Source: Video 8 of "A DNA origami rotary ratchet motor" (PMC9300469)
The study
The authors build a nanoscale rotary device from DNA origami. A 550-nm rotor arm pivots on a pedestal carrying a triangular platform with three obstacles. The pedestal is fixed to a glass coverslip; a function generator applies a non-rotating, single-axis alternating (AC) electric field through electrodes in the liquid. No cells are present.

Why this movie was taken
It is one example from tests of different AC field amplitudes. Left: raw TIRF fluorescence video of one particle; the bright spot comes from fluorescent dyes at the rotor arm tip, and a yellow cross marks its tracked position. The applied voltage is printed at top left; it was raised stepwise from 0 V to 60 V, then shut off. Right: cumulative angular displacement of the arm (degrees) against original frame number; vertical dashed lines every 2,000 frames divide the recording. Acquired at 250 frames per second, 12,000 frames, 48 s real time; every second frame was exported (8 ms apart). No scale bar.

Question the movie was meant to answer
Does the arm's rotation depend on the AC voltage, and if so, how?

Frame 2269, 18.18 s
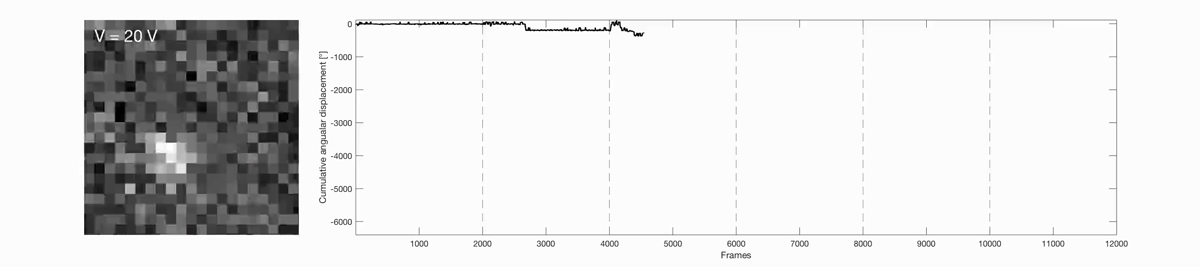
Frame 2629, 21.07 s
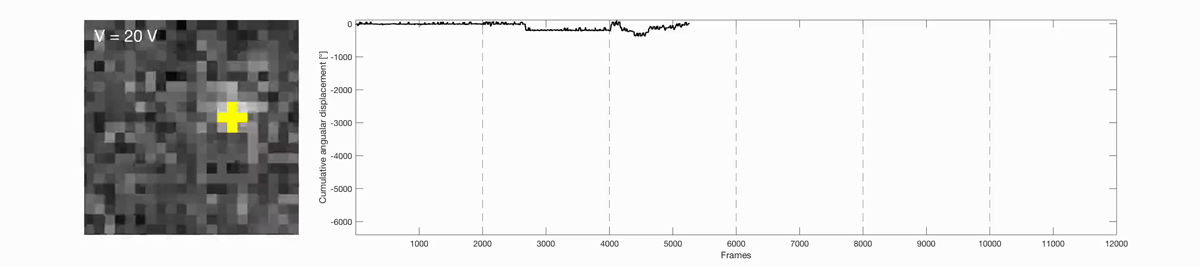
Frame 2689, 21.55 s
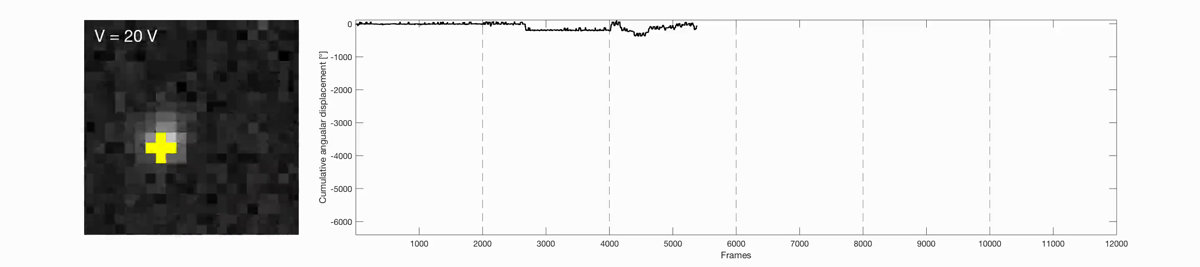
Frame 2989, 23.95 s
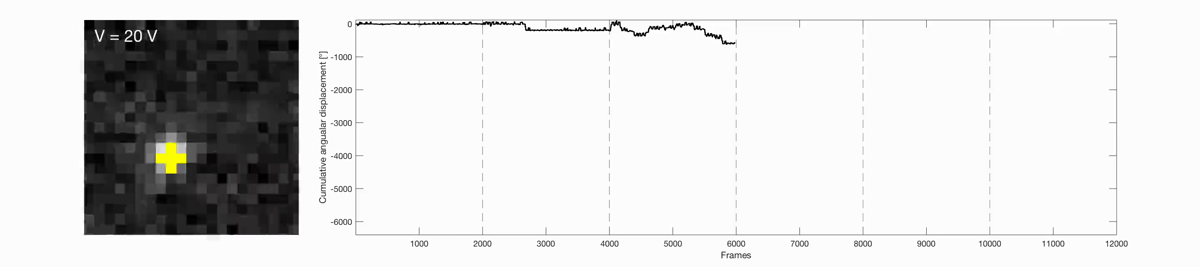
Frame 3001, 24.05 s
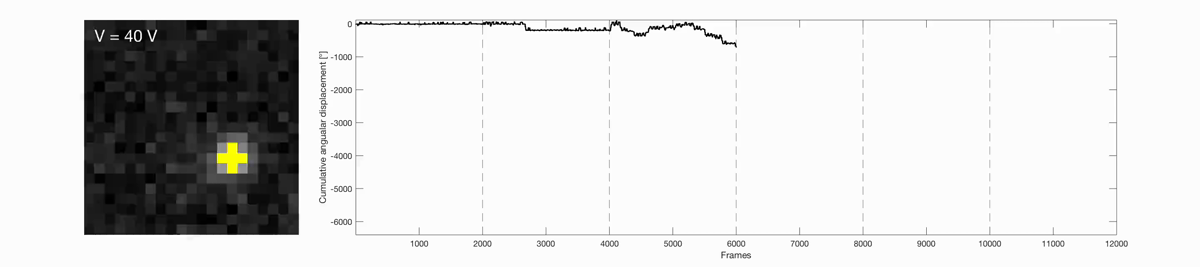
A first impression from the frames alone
The idle swing saturates near 80-110° although the voltage triples, well short of the 180° expected for an arm aligning with each field polarity. Seen: the arm rocks about 80-90° at 20 V, about 100-110° at 40 V and about 95° at 60 V, returning to similar end positions. Established: a charged arm free to follow a strong single-axis field should point along the axis in opposite directions on successive half cycles, about 180° apart. Inference: something stops each swing. Steep steric walls are one possibility, and a sector of about 95-110° is close to the 120° obstacle spacing less the arm and obstacle widths. If so, idle cycles at 60 V may be the arm pressed against obstacles, rather than only being pulled out and back along one path as the notes propose. A field that does not scale with applied voltage, or an error in the pivot position, could mimic this.

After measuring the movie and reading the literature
Stronger field stopped widening one DNA arm's swing
In one of two DNA motors tested over rising voltage, the arm's failed swings stayed near 91-98 degrees from 20 to 60 volts, but in the other motor they kept widening, so barriers on the base are a likely but unproven cause.

Three tests that would settle the cause could not be run: no obstacle-free device was filmed, the field at the arm was not measured, and its axis in the image is not given. What follows is a measurement in one motor, with an inferred cause.

The device is a DNA arm turning over a triangular platform with three obstacles, driven by a field reversing at 5 Hz. The first reader noticed that when the arm fails to step forward it rocks by much the same angle at 20, 40 and 60 V. I re-tracked the tip and sorted it by drive phase. In Video 8 the settled swing is 91, 98 and 93 degrees, and neither end shifts detectably from 20 to 60 V. At 60 V these are true stops, constant over 40 ms.

It does not hold generally. In the only other voltage sweep, Video 7, the swing widens from 74 to 95 to 104 degrees, and one end moves 20 degrees. So 1 of 2 motors is flat. Nor is every swing short: 9 of 54 steps in Video 8 and 32 of 56 in Video 7 at 60 V exceed 135 degrees.

With no field the arm already wanders over most of one sector, and the gaps beyond it stay sparsely occupied when driven. This suggests barriers belonging to the platform. Simulated arms with steep barriers matched the 60 V ends and crossing rate; those without barriers swung too far or kept stepping. But I placed the barriers where the gaps were seen, and no landscape with field proportional to voltage gave a flat swing: the closest rose from 72 to 92 degrees. A field rising less than the printed voltage would flatten it, yet Video 7 ends move between 40 and 60 V. Neither account fits everything. Crossing rates at 40 and 60 V do not differ.

The reader's geometry needs correcting. Three obstacles give six dwell sites, and some motors show opposite arcs joining neighbouring sites. A 95-degree sector probably spans two such sites.

The authors' simulated arm rocks roughly 150-180 degrees at its highest field, unlike the idle cycles here.

The paper reports obstacle trapping and an optimum voltage and plots this trace; I found no stopping angles in its text or the figures viewed. The nearest other paper opened, PMC11066961, explains high-voltage slowing in an obstacle-free rotor without stopping angles in the text read. What remains new is small: stopping angles against voltage in one motor.

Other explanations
1. Barriers plus a field at the arm that grows less than the printed voltage: about 22%. For: Video 8 ends do not move; a run with the field capped at 30 V is nearly flat from 40 to 60 V (66, 75, 73 deg). Against: in Video 7 an end moves 9 deg [0, 16] from 40 to 60 V. Field was not measured.

2. Intrinsic narrow wells, bending or sticking without obstacle edges: about 15%. For: an obstacle-free rotor has two intrinsic minima. Against: barrier-free runs swing too far or keep stepping at 60 V; only a few shapes were tried.

3. Coincidence or drift in one particle, with voltage confounded with time and bleaching: about 8%. For: 1 of 2 motors only; amplitude/noise falls 14.6 to 6.7 from 20 to 60 V.

4. Too slow for 180 deg in 100 ms: about 2%. At 60 V the ends are plateaus. The 1 Hz segments of Videos 5 and 6 showed no modulation at the nominal period, so could not help.

5. Pivot error: about 2%. Shifts change swings by about 6 deg at most.

6. Near-180-deg out-and-back along one path, as in the authors' simulation: about 1% for the Video 8 idle cycles.

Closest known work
PMC9300469 (source, opened): same device and trace; obstacle trapping, six dwell sites, optimum voltage. Left as new: stopping angles of idle cycles against voltage, in one motor.

PMC11066961 (opened) is the nearest separate paper: obstacle-free DNA rotor at 5 Hz, idle cycles, best speed near 150 V and slower at 300 V because the field dominates the landscape. Same: idle cycles and high-voltage slowing. Different: no obstacles, about 1 kBT minima, viscous buffer, and no stopping angles in the text read (its supplement was not opened).

PMC4788491 (abstract only): dwells at docking sites without drive.

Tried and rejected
Generality: dropped, because Video 7 widens with voltage. Proof of steep walls from a simple two-well calculation: weakened, because Langevin runs with barriers also rise with voltage. Slow-drive test at 1 Hz: no modulation at the nominal period (a check failed on a frame-number factor). Field axis from Videos 1, 5, 6: their phase-folded angles run roughly vertical, unlike Videos 7 and 8, and setup drawings do not fix it. End spread as a wall test: SD unchanged at 11-13 deg but signal falls. Crossing rate 40 against 60 V: no difference in either motor.

